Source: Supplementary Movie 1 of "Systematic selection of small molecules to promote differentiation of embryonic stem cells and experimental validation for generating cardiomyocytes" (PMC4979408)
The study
The authors use gene expression matching and target prediction to choose four compounds (butyrate, famotidine, prilocaine, bethanechol), then test what each does to cardiac differentiation of mouse embryonic stem cells (line RB20, C57BL/6). Embryoid bodies (EBs) form in hanging drops for 2 days, are kept in suspension to day 7, then plated on gelatin-coated wells to about day 13-15.

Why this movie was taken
Movies 1-4 belong to the qualitative, by-eye comparison of cultures treated with compound from day 2 to 7 and controls, looking at EB morphology, expansion and contraction. The caption does not say which treatment, control or day this file shows. Single panel, apparently transmitted light, with no fluorescent marker described; black side borders are not part of the specimen. No clock, frame interval or scale bar is given; the playback speed relative to real time is unknown. The paper does not identify the individual structures in view.

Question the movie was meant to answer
Is there any contractile movement in the culture, and if so where, how large and how regular is it?

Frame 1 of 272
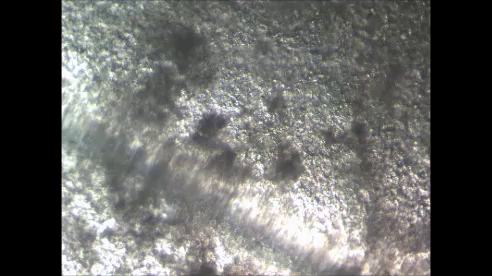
Mouse embryonic stem cells, once aggregated into embryoid bodies, differentiate into a mixed tissue, and some of its mesodermal cells can become cardiomyocytes. In such cultures generally, a spontaneously depolarising cell lets in calcium, the sarcomeres shorten, and gap junctions pass the excitation to neighbours so that a patch beats together, dragging along attached cells that cannot contract. The study asks whether a compound given from day 2 to 7 changes how much of this tissue forms and how well it beats. Which treatment or control this culture received is not stated.

Here the cells have built a dense, multilayered sheet, probably an embryoid body outgrowth: close-packed granular texture fills the view, and single cell borders are mostly lost. Darker clumps scattered through it are probably thicker or more compact aggregates, or dead cells and debris, since contrast here comes only from how tissue scatters and absorbs light. A broad, smoother band crosses the sheet obliquely, with fine streaks running across it. It could be a fold, a cleft or a ridge of aligned cells, and defocus or movement could also smear it. One still frame cannot identify cardiomyocytes or reveal beating. Rhythmic, local displacement that returns to its starting position would be the evidence for contraction.

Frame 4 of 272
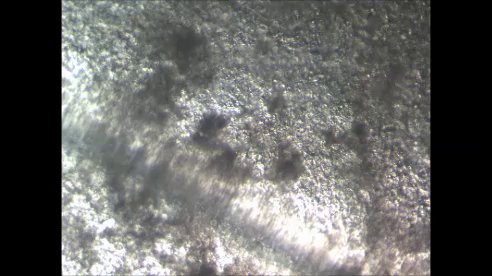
The outgrowth moves slightly but as a coherent tissue over these frames. It stays still through frame 3, then at frame 4 the streaked tissue along the band slides by a little under 0.2% of the field width, away from the band's nearer end, where it meets the field margin. The aggregates and granular sheet shift less, so the architecture is preserved while the tissue is strained slightly.

A shared movement with a direction is more than texture flicker. It could be a pull from contractile cells, with sarcomeres shortening as calcium rises, or the elastic recoil of tissue that was already under tension when the recording began, as calcium is pumped back into the sarcoplasmic reticulum or out of the cell. A nudge to the dish is less likely, because it would move everything equally. One step cannot separate pull from recoil.

The streaks across the band persist in nearly the same places, which makes a brief movement smear less likely and favours a standing fold, cleft or ridge, probably partly out of focus. Frame 4 is therefore not a safe resting reference; the position where the tissue settles would be.

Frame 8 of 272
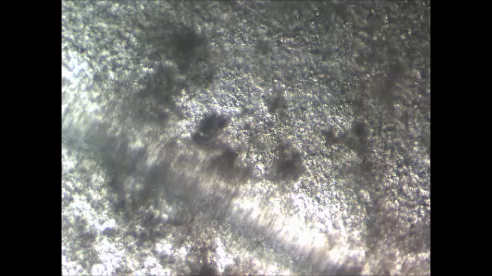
The outgrowth finishes its slide and comes to rest. At frame 6 the streaked tissue and its neighbours move further in the same direction as at frame 4, and from frame 6 to frame 8 they hold still. Movement that slows to a stop and then holds is what relaxing tissue does as sarcomeres lengthen and the stretched cells and matrix recoil, so these frames probably show the end of a relaxation whose contraction came before or at the start of the recording.

The clustered cells on the far side of the band, away from the aggregates, sharpen abruptly at frame 6 and stay sharp. They also shift sideways with the rest of the tissue, so the change is more than video compression; the return probably brings them back into the plane of focus, which implies that the tissue moves vertically as well.

Only the return has been seen, not a full contraction. If cardiomyocytes drive it, the same cells should be displaced again from this resting position and come back at repeated intervals.

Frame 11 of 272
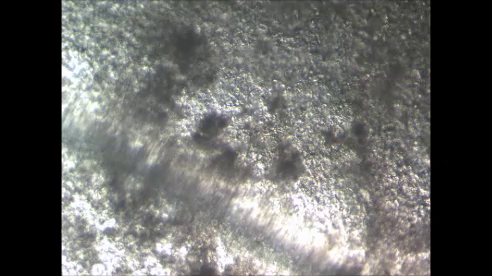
The culture begins to contract. The outgrowth rests through frame 10; at frame 11 the granular tissue between the largest aggregate and the nearer end of the band is drawn toward that aggregate, by about 0.35% of the field width. The streaked tissue and the sheet around the paired aggregates also move toward this region, from several directions, while the far corner of the sheet beyond the aggregates stays put. Convergence on one region, with still tissue elsewhere, points to cells there shortening and dragging their neighbours, and argues against drift or a knock to the dish.

The same region softens as it moves, so the pull probably also lifts or tilts the thick tissue out of focus. Cardiomyocytes are the likely source in such a culture, though nothing here labels them.

Across the band, the clustered cells have only begun to follow, and they remain fairly sharp. They are probably towed through the tissue between, or reached slightly later by the excitation. Each image is held for two or three frames, so a delay this short is only roughly timed.

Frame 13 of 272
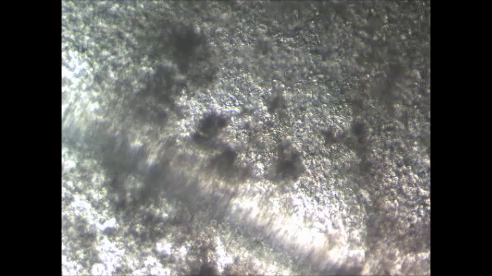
The contraction spreads and reaches its full extent so far. The outgrowth, unchanged from frame 11 to 12, moves further at frame 13: the streaked tissue along the band is now pulled by about 0.3% of the field width, partly toward the band's nearer end, and the sheet around the paired aggregates is carried the same way. The clustered cells across the band, which had barely begun to follow, are displaced nearly twice as far and lose fine detail as they move. Their softening is therefore part of the pull, not its release.

The tissue that moved first, beside the largest aggregate, is already slipping back a little while the rest is still being drawn in. Either the contraction travels along the outgrowth, or a second contractile region near the band's end now pulls against the first; gap junctions could link the two. The far corner of the sheet remains still, so the pull fades with distance through passive or better-anchored tissue.

This is one contraction, with its source placed roughly. A repeat from the same resting position would be needed to show a rhythm.

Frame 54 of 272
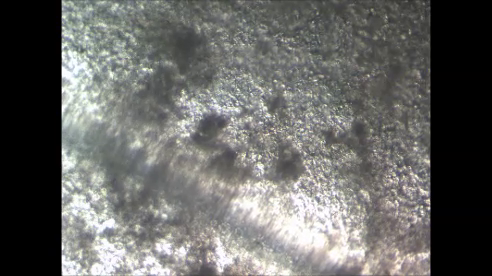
The outgrowth beats repeatedly. The contraction under way at frame 13 is over by about frame 17, and further contractions peak near frames 27, 38 and 52, each returning to the same resting position; frame 54 catches the tissue part-way through relaxing. Mouse embryoid bodies are known to form spontaneously contracting cardiac areas within about 10 days of culture [PMC10339090], so a pacemaking patch of cardiomyocytes is the likely driver, with calcium clearance and elastic recoil restoring the tissue between beats.

Each beat has two stages. The tissue beside the largest aggregate is drawn in first; then it gives way, and much of the outgrowth shifts toward the nearer end of the band. A contraction passing from one region to the next would do this, as would two linked contractile regions that shorten slightly out of step. The streaked band moves most, by about 0.3-0.4% of the field width, and the far corner of the sheet hardly at all.

The softening and sharpening beside the band follow these beats, so they probably reflect tissue moving in and out of focus. Spacing is about 13 frames, and the two- to three-frame hold of each image accounts for much of its variation.

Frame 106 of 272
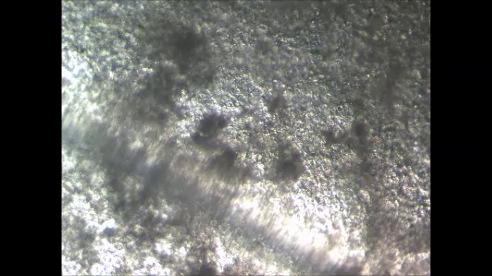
The outgrowth keeps beating at the same pace and strength from frame 54 to frame 106. Contractions peak near frames 65, 79, 90 and 104, about 13 frames apart, and move the tissue as far as the earlier ones did. Frame 106 falls in a relaxation, with the tissue still about half-way from its resting position. Between beats the aggregates, streaks and clustered cells return to the same places, so the cells' adhesions and matrix recoil fully and no contracture, tear or spreading front builds up.

The order of movement also repeats: the tissue beside the largest aggregate is drawn in first, then the pull turns toward the nearer end of the band. A pattern this constant suggests that one pacemaker leads each time and that excitation takes much the same route through coupled cells, though motion alone cannot show the electrical path.

The amplitude is small, less than 0.5% of the field width even at the streaked band, which is why the beat is hard to see by eye. The contractile cells are probably few, or are loaded by a thick passive sheet.

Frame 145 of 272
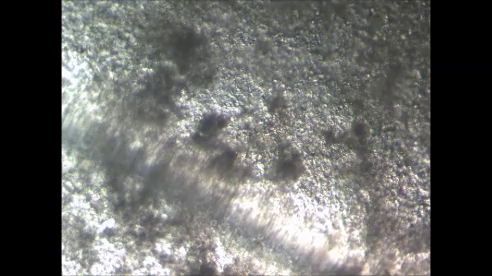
The outgrowth continues its rhythm from frame 106 to frame 145, with contractions peaking near frames 118, 129 and 143. Their size matches the earlier beats, so the contractile cells show no sign of tiring or gaining strength. Frame 145 catches a relaxation, and the small differences in sharpness beside the band belong to this cycle of movement.

Each contraction reaches its peak within about five frames and fades over roughly six to eight, after which the tissue rests for a few frames. Frame-holding blurs these times, but a rise somewhat quicker than the fall fits sarcomeres that shorten as calcium enters and lengthen as it is cleared, with recoil of the stretched matrix helping. The tissue settles at the same resting position each time, so relaxation is complete before the next beat begins.

The dark aggregates are carried along with little change in their spacing and show no beat of their own. They are probably passive passengers, whereas the streaked band lies in the path of the strongest pull.

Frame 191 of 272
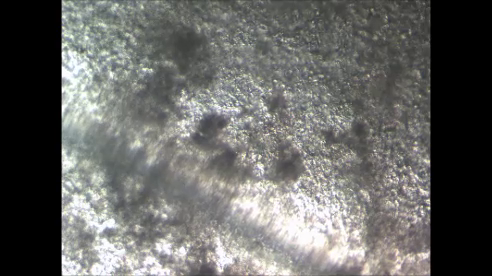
The outgrowth goes on beating from frame 145 to frame 191, with contractions peaking near frames 154, 163, 175 and 188, and frame 191 falls in the last relaxation. Amplitude is unchanged, and the tissue still returns to its resting position.

The rhythm appears to hurry once, with the peaks at 154 and 163 only nine frames apart. At frame 154 the tissue is near full contraction, yet the next image, at frame 157, shows it almost relaxed; the next contraction is already rising at frame 159. Every other beat here passes through intermediate positions that are absent from this one. A few missing recorded images are therefore the likelier cause. A true premature beat is possible, but cells that relaxed so much faster in one beat alone, then fired again at full strength with no pause after, would be unusual.

On either side of this step the beats follow the same course, starting beside the largest aggregate and turning toward the nearer end of the band, so the pacemaker and its route through the tissue seem not to have changed.

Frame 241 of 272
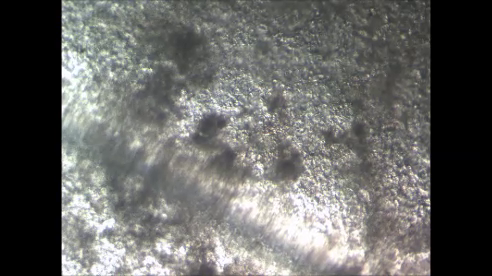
The outgrowth keeps a steady beat from frame 191 to frame 241. Contractions peak near frames 202, 216, 227 and 239, about 13 frames apart, with the tissue fully relaxed in between. Frame 241 shows it still contracted, just past a peak: the streaked band is pulled toward its nearer end, and the clustered cells beyond the band are displaced with it.

In other cultures, outgrowth cells crawl and rearrange over tens of minutes to hours. No such rearrangement appears here, and beating embryoid bodies usually cycle on a scale of about a second, so the recording probably covers seconds, too short for growth or migration.

Over this stretch the tissue moves as a mechanically coupled sheet. Nearly all the visible tissue takes part, including much of the granular sheet beyond the aggregates, and the movement dies away only toward the far corner. So wide a reach from a small pull fits cells well joined by adhesions and matrix, whether or not most of them contract. Few may do so, since passive cells can be towed.

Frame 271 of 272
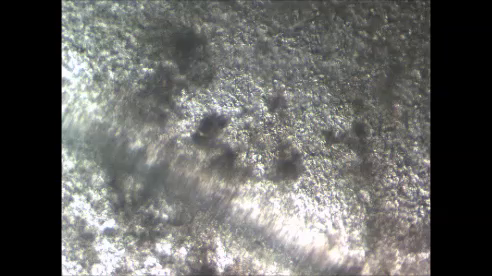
The outgrowth contracts twice more, peaking near frames 252 and 266, and ends the recording almost fully relaxed at frame 271. These beats are as large as those at the start, so the contractile cells have neither weakened nor strengthened, and the tissue has returned to the same resting shape.

The step at frame 271, with texture changing on both sides of the band, is largely the last stage of this relaxation: the tissue moves back from its partly contracted position at frame 268. A full refresh of the video image probably falls there too, as at frames 91 and 181, and adds a texture change that is not biological. The beats themselves come about every 13 frames and move tissue in a consistent direction, which such refreshes do not.

The tissue is therefore probably driven by a small cardiomyocyte region that starts each beat beside the largest aggregate and works against a larger passive or weakly contractile sheet. Motion cannot prove cell identity or separate active from towed cells, and one view cannot show whether a compound altered cardiac differentiation.

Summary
This outgrowth beats weakly but steadily from start to finish. Cardiomyocytes in embryoid bodies generally depolarise spontaneously, let in calcium and shorten, and gap junctions spread the excitation while attached passive cells are dragged along.

The recording opens with the tissue already contracted; it relaxes by frame 6, and 21 further contractions follow, peaking near frames 13, 27, 38, 52 and on to 266. In each, the tissue between the largest aggregate and the nearer end of the band is drawn in first, toward that aggregate; the pull then turns toward the band's end, and the tissue recoils to the same resting position. Cells beside and across the band soften and sharpen as they move, probably because they also tilt or rise out of focus. Frames 54, 106, 145 and 191 fall in relaxations and frame 241 just after a peak; frame 271 is almost at rest. Amplitude shows no trend, and there is no contracture or detachment.

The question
Largely answered: contraction is present. About 95% of the sampled field moves. Movement starts beside the largest aggregate, is largest in the streaked band, is smaller but clear around and beyond the aggregates, and almost vanishes only in the far corner. It is slight: about 0.2% of the field width on average at peak and up to 0.4% in the band, which cannot be converted to micrometres. Beats come about every 13 frames, and most of the spread (11-14 frames) is within what the two- to three-frame hold of each image would produce. The tissue is more than half-way displaced for about half of each cycle. Video refreshes recur every 90 frames and do not explain a 13-frame rhythm with a consistent direction; Supplementary Movie 2, measured the same way, shows refreshes but no such rhythm. The beat rate in real time, cell identity and treatment effect remain unknown.

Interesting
1. The direction of pull turns within each beat, from the tissue beside the largest aggregate to the band's end. A contraction may travel along the outgrowth, or two linked regions may shorten out of step; in sheets of human stem cell-derived cardiomyocytes, contraction can start at several sites and need not follow the order of excitation [PMC7511828]. Confidence is high for the turn, low for the cause. Calcium imaging at a known frame rate, with motion tracking of the same field, would test it.

2. The one irregular stretch, peaks at 154 and 163, lacks the intermediate positions seen in other beats, so it is more likely a short gap in the recording than an ectopic beat. Confidence is moderate. The original file with its frame times, or field potentials on a multielectrode array, would decide.

3. The streaked band moves most although the pull begins elsewhere. It may be a compliant fold, or aligned cells that themselves contract. Confidence is low. Staining the same field for cardiac troponin T, connexin 43 and collagen, and a reversible block with a myosin inhibitor such as blebbistatin, would separate muscle from towed tissue.

